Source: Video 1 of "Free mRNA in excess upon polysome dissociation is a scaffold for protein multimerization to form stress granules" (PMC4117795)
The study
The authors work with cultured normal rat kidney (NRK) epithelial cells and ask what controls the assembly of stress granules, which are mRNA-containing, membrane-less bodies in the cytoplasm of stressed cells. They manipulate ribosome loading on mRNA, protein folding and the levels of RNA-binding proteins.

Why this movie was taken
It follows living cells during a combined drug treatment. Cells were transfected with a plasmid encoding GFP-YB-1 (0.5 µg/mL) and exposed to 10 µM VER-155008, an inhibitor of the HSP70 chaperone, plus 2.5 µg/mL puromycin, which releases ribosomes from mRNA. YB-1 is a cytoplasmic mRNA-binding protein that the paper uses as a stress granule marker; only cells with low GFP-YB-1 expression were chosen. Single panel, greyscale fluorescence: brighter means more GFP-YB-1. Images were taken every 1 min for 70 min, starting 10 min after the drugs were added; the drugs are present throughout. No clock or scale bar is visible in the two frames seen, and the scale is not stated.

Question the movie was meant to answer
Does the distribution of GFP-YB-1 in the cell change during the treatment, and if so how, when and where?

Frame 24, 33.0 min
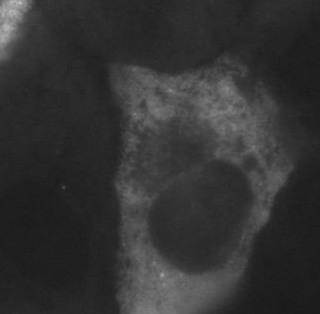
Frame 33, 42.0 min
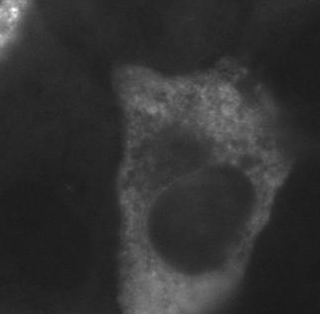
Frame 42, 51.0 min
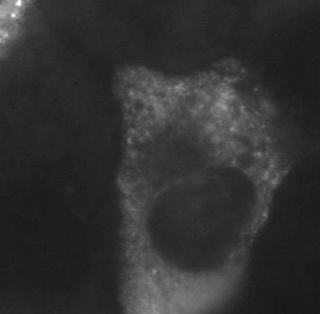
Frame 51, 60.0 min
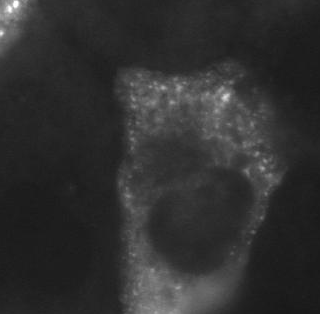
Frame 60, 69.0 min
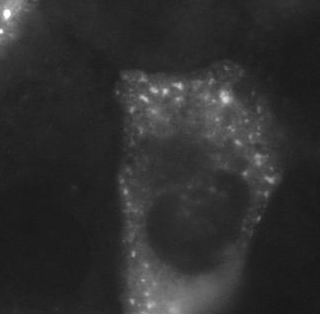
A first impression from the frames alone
A diffuse GFP-YB-1 cloud occupies the future site of the largest granule about 20 min before a compact body forms there. Seen: a soft bright patch without sharp borders is present here from about 37-43 min. It is still there at 45-57 min, drifts slightly toward the edge, becomes a bright cluster at 59-61 min and is one compact body by about 65-69 min. A second, weaker patch toward the opposite corner at 41-43 min lies near where other granules later crowd. Inference: mRNPs may first enrich loosely in a micron-scale domain and only later compact, a two-step route rather than random nucleation followed by growth. A locally thicker cytoplasm, offering more mRNPs, is the main alternative.

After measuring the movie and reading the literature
Largest stress granule forms in already bright cytoplasm
In one cell, a modestly brighter, grainy patch sits for about 20 minutes where the largest stress granule then condenses, but that place was bright from the start and brightness did not detectably predict where the cell's other large granules formed.

What is untested comes first. One patch, one granule and one cell were available. There is no inert volume marker, no z-stack and no second assembly movie, so the cause of the patch cannot be settled.

The patch itself is real. In this cell YB-1 starts spread through the cytoplasm and ends in several dozen granules. Where the largest one forms, the coarse brightness rises from about 1.7 to 2.1 times the regional mean between 35 and 50 min. A compact body then appears at 57-62 min. Drift is negligible and nothing clips in this cell at that time.

Three results narrow its meaning. The place was bright from the start, near the 91st percentile at 12-21 min, and a fixed disc gains only 20% in all. The patch is grainy, with about five foci per frame, but other regions acquire as many, so foci are not peculiar to it. And the neighbouring edge withdraws while the flank loses more signal than the patch gains, making inward packing plausible, although flow analysis did not demonstrate it.

Thickening alone is not enough. The dimmest pixels stay level as the brightest rise. The local budget also shows material moving into the core: until 57 min the core gains with little loss nearby, and afterwards the surrounding ring loses more than the core gains. The lower half of the patch fades as the middle brightens, while the upper half does not. This sequence fits foci gathering and feeding one body, and it equally fits enrichment followed by compaction at this one site.

The two-step claim, however, needs patches to mark later large granules. The largest rise in the upper cytoplasm, next to this patch, produced none. Patch-time brightness did not predict the largest six, the largest twelve or all forty-two granules against sites at matched distance from the edge. Relative change gave one weak positive, for all forty-two (p=0.015, uncorrected), and no relation to granule height. The reported second patch was as bright before as during. With a single cell these tests are weak; they fail to support the rule rather than disprove it.

I favour the ordinary reading, at about 0.65: foci grow and gather in already bright, perhaps compacted cytoplasm. Fusion itself is inferred. Growth of stress granules by accretion and fusion of small ones is documented, most closely in PMC5014549 (also). The source text searched, Figures 2, 4, 6, 8 and 9, the supplementary legends and Figures S5 and S7 do not describe the patch. Video 2 shows disassembly and cannot replicate it.

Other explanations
A. Two-step domain, loose enrichment then compaction (about 0.2). For (n=1): patch precedes the compact step by 20 min; the neighbourhood gains signal first without annulus loss, then the annulus empties as the core grows. Against: it needs patches to mark later large granules. The largest coarse rise in the upper cytoplasm, (127,209), +19.5 units, made no large granule (late band maximum 24 against 71 near the patch). Against distance-matched sites, patch-time brightness fails for the top 6 (p=0.27), top 12 (p=0.42) and all 42 (p=0.36). Change from early frames fails for the top 6 (p=0.53) and 12 (p=0.43), no relation to height (rho 0.07); for all 42 it is weakly positive (1.03 against 0.98, p=0.015, uncorrected). Mass correlated with coarse brightness at frames 3-12 (rho 0.40, p=0.04) and 45-56 (0.49-0.59), the latter when granules are already forming.
B. Thickness or retraction alone (about 0.12). For: early brightness, edge retreat. Against: percentile test and local transfer into the core.
C. Focus, drift, bleaching or display (about 0.03). Drift at most 0.4 px, regional mean steady at 42-44, no clipping. Slow local focus change not excluded.

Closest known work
Nearest: PMC5014549 (passages opened): live GFP-G3BP1 in arsenite; early granules grow by accretion and fuse into larger ones. Same: small foci, then a large body. Differs: marker, cell, stress; no pre-patch in passages read. Left as new: only one unreplicated bright patch before one granule.
PMC3132543 (passages opened): review; small foci coalesce, microtubules needed.
PMC3216988 (passages opened): small granules coalesce near the nucleus; differs in location.
PMC10427612 (passages opened): NELF clusters precede nuclear condensates, large ones sweep up small; not a micron-scale loose domain.
PMC8464072 (passages opened): YB-1 opposes granule assembly; no precursor sites in passages read.
PMC12511761 (passages opened): live initiation kinetics only.
PMC12668231 (not opened, abstract opening only): yeast mRNP condensation precedes visible granules.

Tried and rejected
First tracking started on the wrong granule, (90,178), whose peak is marginally higher; redone on the largest by mass. Tracking before about 38 min follows texture and was not used for identity. Optical flow: no convergence beyond controls. My earlier reading that foci become persistent from 39 min specifically in the patch did not survive averaging and control regions (a check against). A symmetric two-lobe merger was dropped because the upper lobe stays level. The bright lower cell margin was dropped as a control because its signal fell as the edge moved. The neighbour cell is cut by the frame and clips. Video 2 cannot test assembly.

